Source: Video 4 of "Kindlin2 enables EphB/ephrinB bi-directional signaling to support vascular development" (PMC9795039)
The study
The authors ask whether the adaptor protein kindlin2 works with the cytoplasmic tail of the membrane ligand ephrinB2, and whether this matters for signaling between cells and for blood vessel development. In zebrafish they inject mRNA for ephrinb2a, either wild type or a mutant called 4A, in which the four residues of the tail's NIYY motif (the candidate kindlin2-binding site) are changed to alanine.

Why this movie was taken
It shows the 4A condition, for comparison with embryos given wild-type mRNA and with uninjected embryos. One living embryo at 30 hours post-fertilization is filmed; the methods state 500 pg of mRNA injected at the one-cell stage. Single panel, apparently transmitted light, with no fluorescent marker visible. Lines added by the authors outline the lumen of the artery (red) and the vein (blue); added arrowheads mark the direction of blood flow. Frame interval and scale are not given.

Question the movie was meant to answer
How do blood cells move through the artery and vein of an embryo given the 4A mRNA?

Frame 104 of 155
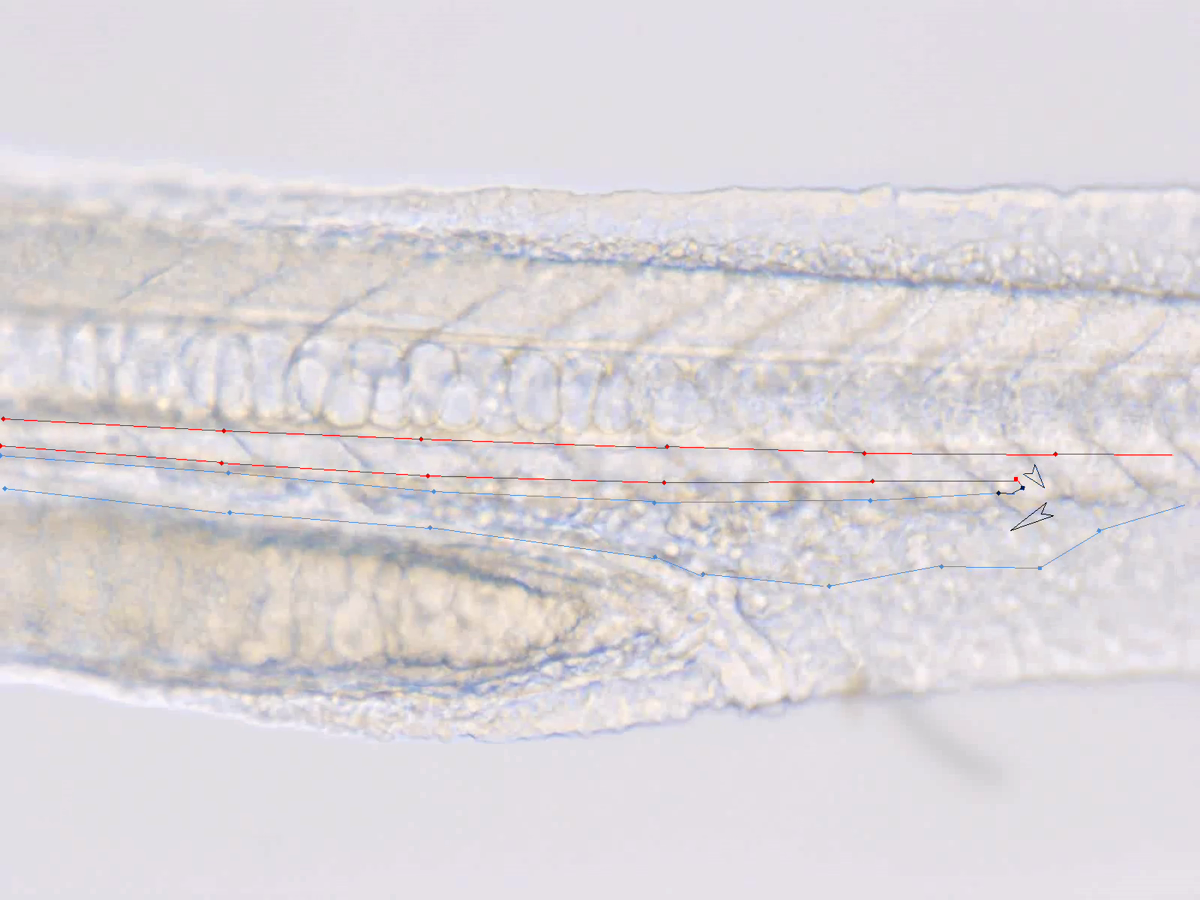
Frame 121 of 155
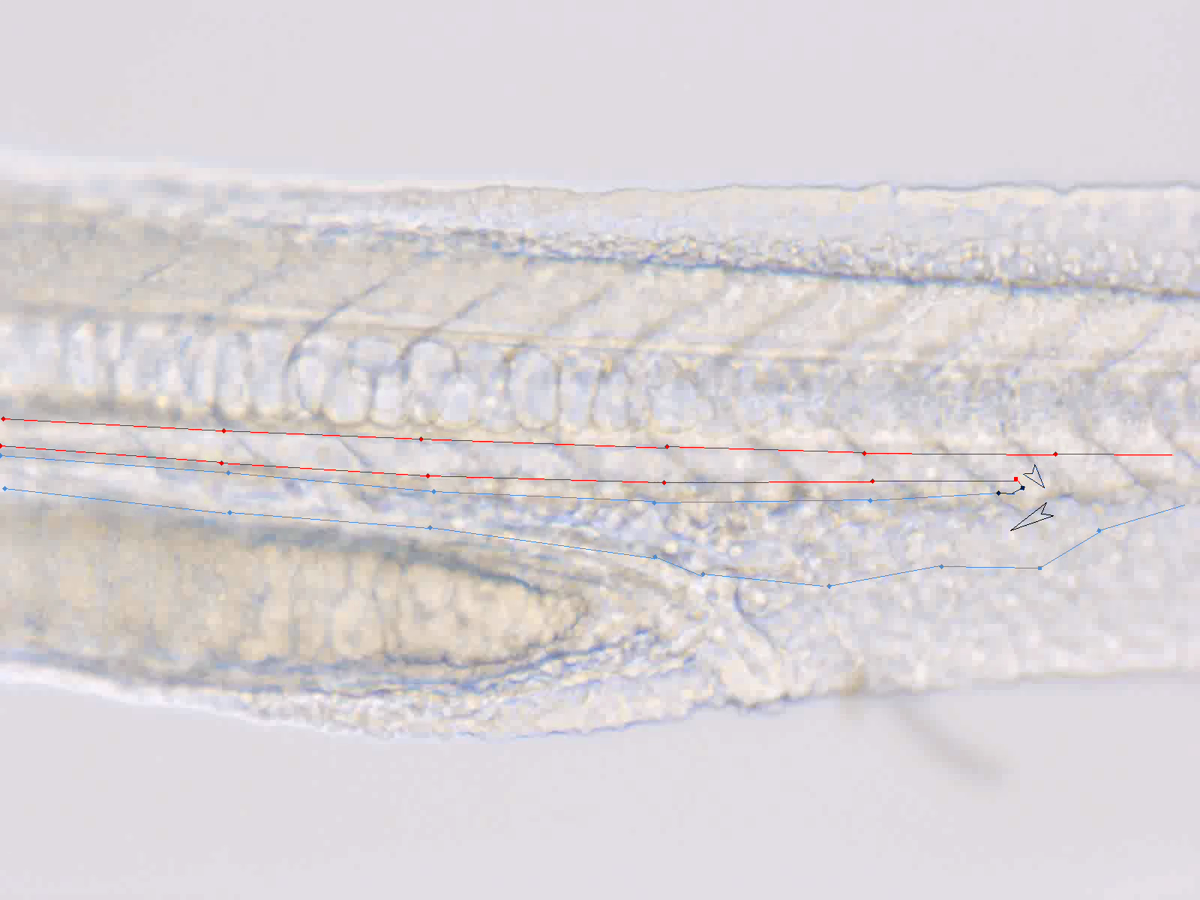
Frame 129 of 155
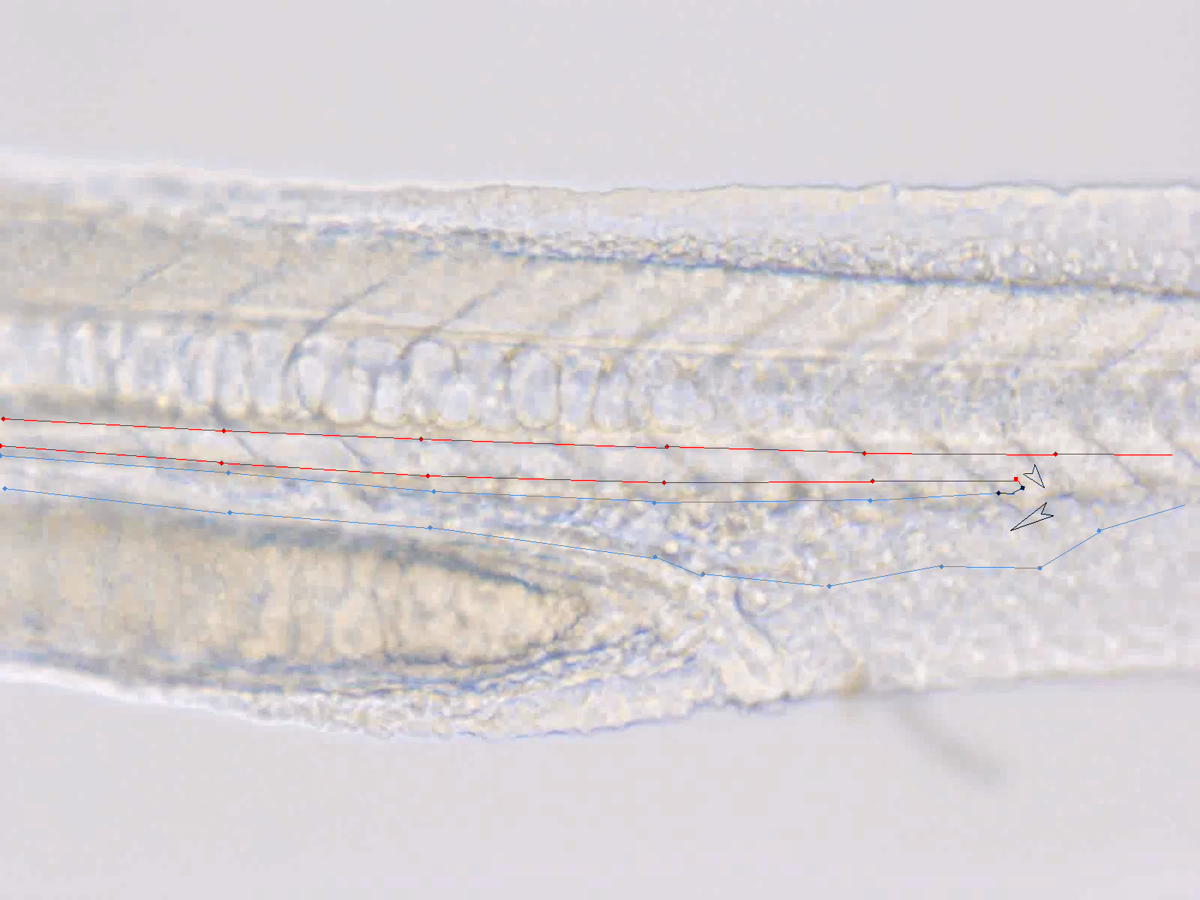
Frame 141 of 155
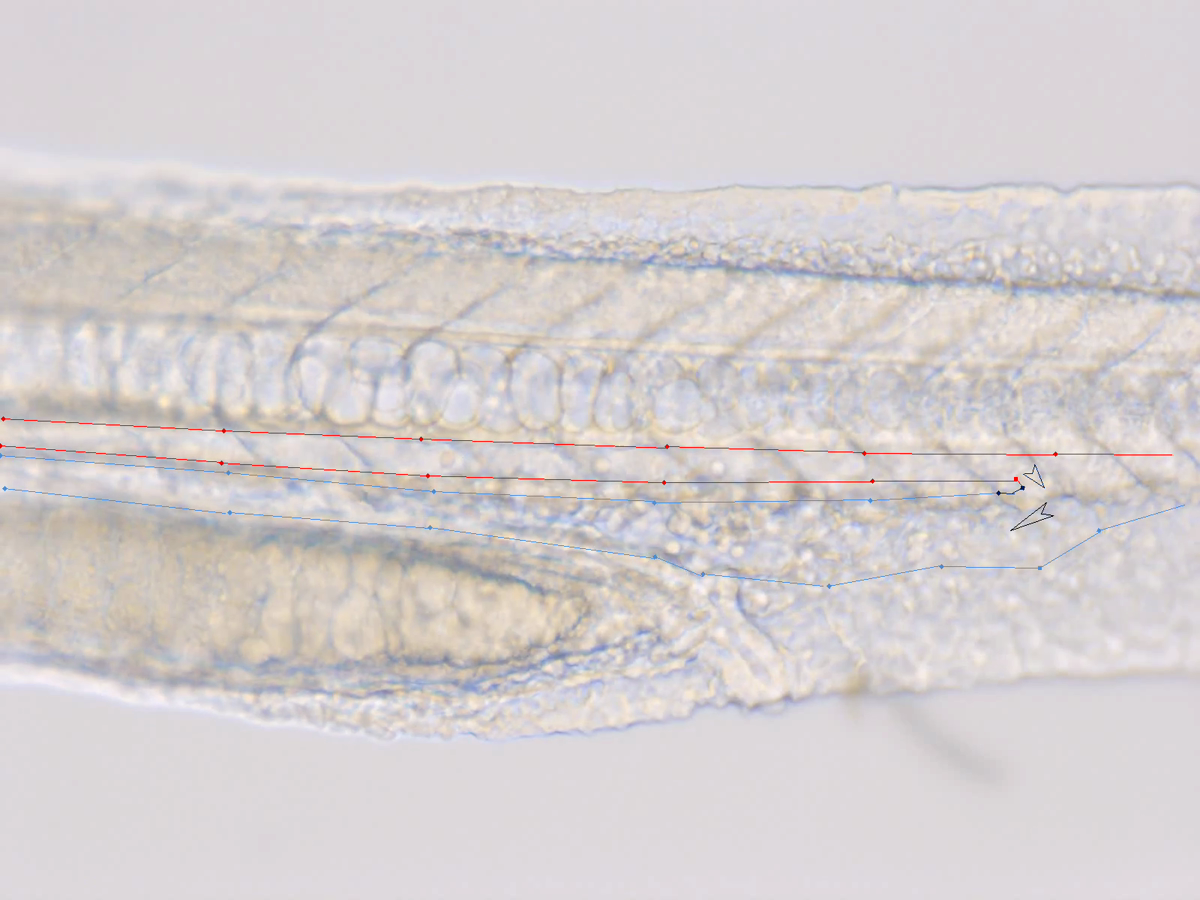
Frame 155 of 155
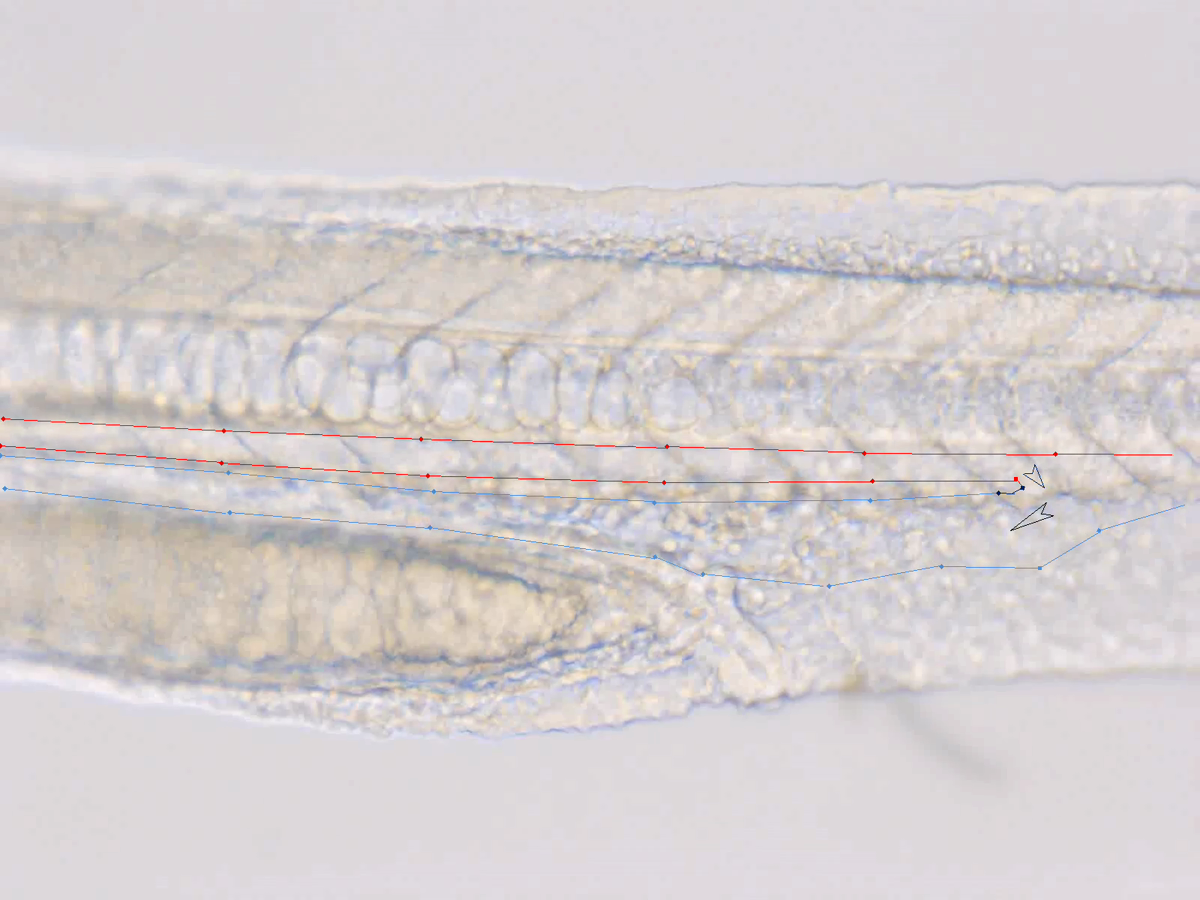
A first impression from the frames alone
Single blood cells arrive, park side by side at one spot on the ventral venous edge, and at least one later leaves. Seen on full playback (notes): cells slow sharply at this corner. Two settle next to each other by about frame 121, a third slows beside them, and others keep passing on the dorsal side. One is released near the end while at least one stays. The parked cells do not move with the pulse. Repeated arrest at one address suggests a property of the place, such as adhesive endothelium, a recess of the forming plexus or a separation pocket where the vein narrows, and not random sticking. Inference only: expressing ephrinB2a or the 4A form outside arteries could change how blood cells interact with venous wall, but pockets like this may be normal at this age.

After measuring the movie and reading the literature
Blood cells queue at one vein spot
In one zebrafish embryo given the mutant ephrinB2a mRNA, all six blood cells followed along the bottom of the tail vein slowed at the same place, four were held up there in a queue and about one then left, but cells also stalled elsewhere in that vein and neither the cause nor any link to the mutant was tested.

Untested first. The movies carry no endothelial label, no depth and no frame interval, and only one uninjected embryo shows the same region. Cause, contact with the wall and any effect of the mRNA are therefore open.

What is seen. With fixed tissue subtracted, blood cells in the ventral lane of the tail vein can be followed one by one. Six of six slow just behind the yolk extension, to a median 0.29 of their upstream speed. Two of two scorable dorsal cells keep their speed. Two of the six pass. Four are held: a touching pair from about frame 108, a third from about 122, a fourth from about 138. One cell leaves at frames 145-149 and another sits against a dark arc of tissue. Whether the one that left was parked or the newcomer cannot be told. The lead position stays filled for about 48 frames, to the end, though not certainly by the same cell, since its patch changes in the last frames.

What speaks against a simple story. Most dorsal tracks broke at the site, so the lane contrast rests on two cells, and one further dorsal cell was itself slow there in frames 1-8. The site is not unique: four to six cells rest or creep at the caudal corner of the vein early on, another near the arrowheads, and one bright cell creeps along the vein while others overtake it.

What it probably is. Shared slowing at one position, queuing, and a fixed structure beside the queue suggest local shape, such as a gap or pillar of a forming plexus, with sparse flow. Transient adhesion may add to it and would better explain the creeper. Fig 5D and E show a holey plexus in both 4A and uninjected embryos, and such remodelling is known at this age.

The control. The uninjected embryo shows no parked cell in its ventral lane, and the test would have found one; one faint, slowly brightening spot is undecided. Its cells cannot be tracked between frames, so flow is faster or sampled differently. One embryo against one shows no effect of 4A, though 4A protein was made (Fig S6).

The paper. It scores flow as defective or not and says defects were absent with 4A. Stalled venous cells are not mentioned in what was read, and the Fig 5 source data holds only gels. The nearest opened work reports bulk red-cell accumulation in a poorly formed caudal plexus. What is left as new is the cell-by-cell detail in a single embryo.

Verdict: a sound observation, probably ordinary.

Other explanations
(a) Transient adhesion to the venous wall, normal for this age or for a slow embryo (about 25%; may combine with the above). For: one creeping cell passed by faster ones, and other rest sites. Against: slowing of 6 of 6 ventral cells at one x does not need adhesion. Contact not testable. (b) Adhesion or altered plexus caused by ephrinB2a-4A (about 5%). For: 4A protein is made in embryos, with a stronger band than wild type (Fig S6A); V3 shows no parked cell. Against: one embryo each, unmatched flow and sampling, no wild-type-mRNA embryo with flow here. (c) Different cells, such as early myeloid cells (about 7%). For: the creeper is bright and large. Against: queued cells arrive at the speed of other blood cells. (d) Compression freeze or fixed tissue (about 3%). Against: tracked arrival, persistence through refreshes and 2-3 px of embryo movement.

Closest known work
Nearest opened: PMC7653363 (passages): red cells accumulate in the caudal vein plexus of slc39a5-depleted embryos with delayed plexus growth, not in controls. Same place and same link to an immature plexus; differs in being bulk accumulation. Left as new: only the cell-by-cell detail of slowing, queuing and release at one place, in one embryo. PMC10706262 (passages): pillars and meshes of the forming plexus, primitive plexus by 32-36 hpf, vein filled with blood cells without a heartbeat; no stalls in the passages read. PMC5054008 (opened, word search only): red-cell motion modelled in this plexus; no match for stuck, stop, adhesion, stagnation, lodge or slow. PMC8222393 (passages): injected tumour cells arrest in the plexus at permissive flow; foreign cells. PMC8564058, PMC8318303: abstracts only. Searches on ephrinB2/EphB4 with blood-cell adhesion and erythroblast attachment near the onset of circulation gave no direct match.

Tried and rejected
Fixed tissue: true of two bright round cells nearby, not of the queue. Drift: about 3 px at most, corrected. Compression freeze: rejected. One single address: rejected, at least two other rest places. Trackers: the simple one jumped between touching cells, the creeper was lost after about frame 88, and the linked tracker scored only 8 of 20 moving tracks at the site because most dorsal tracks broke there. Cell counts by threshold too noisy to compare flow density. Pulse-locking was not measured, so 'does not move with the pulse' rests only on centroid sd below 1 px. Arrest maps in V2 and V5 noise-limited.

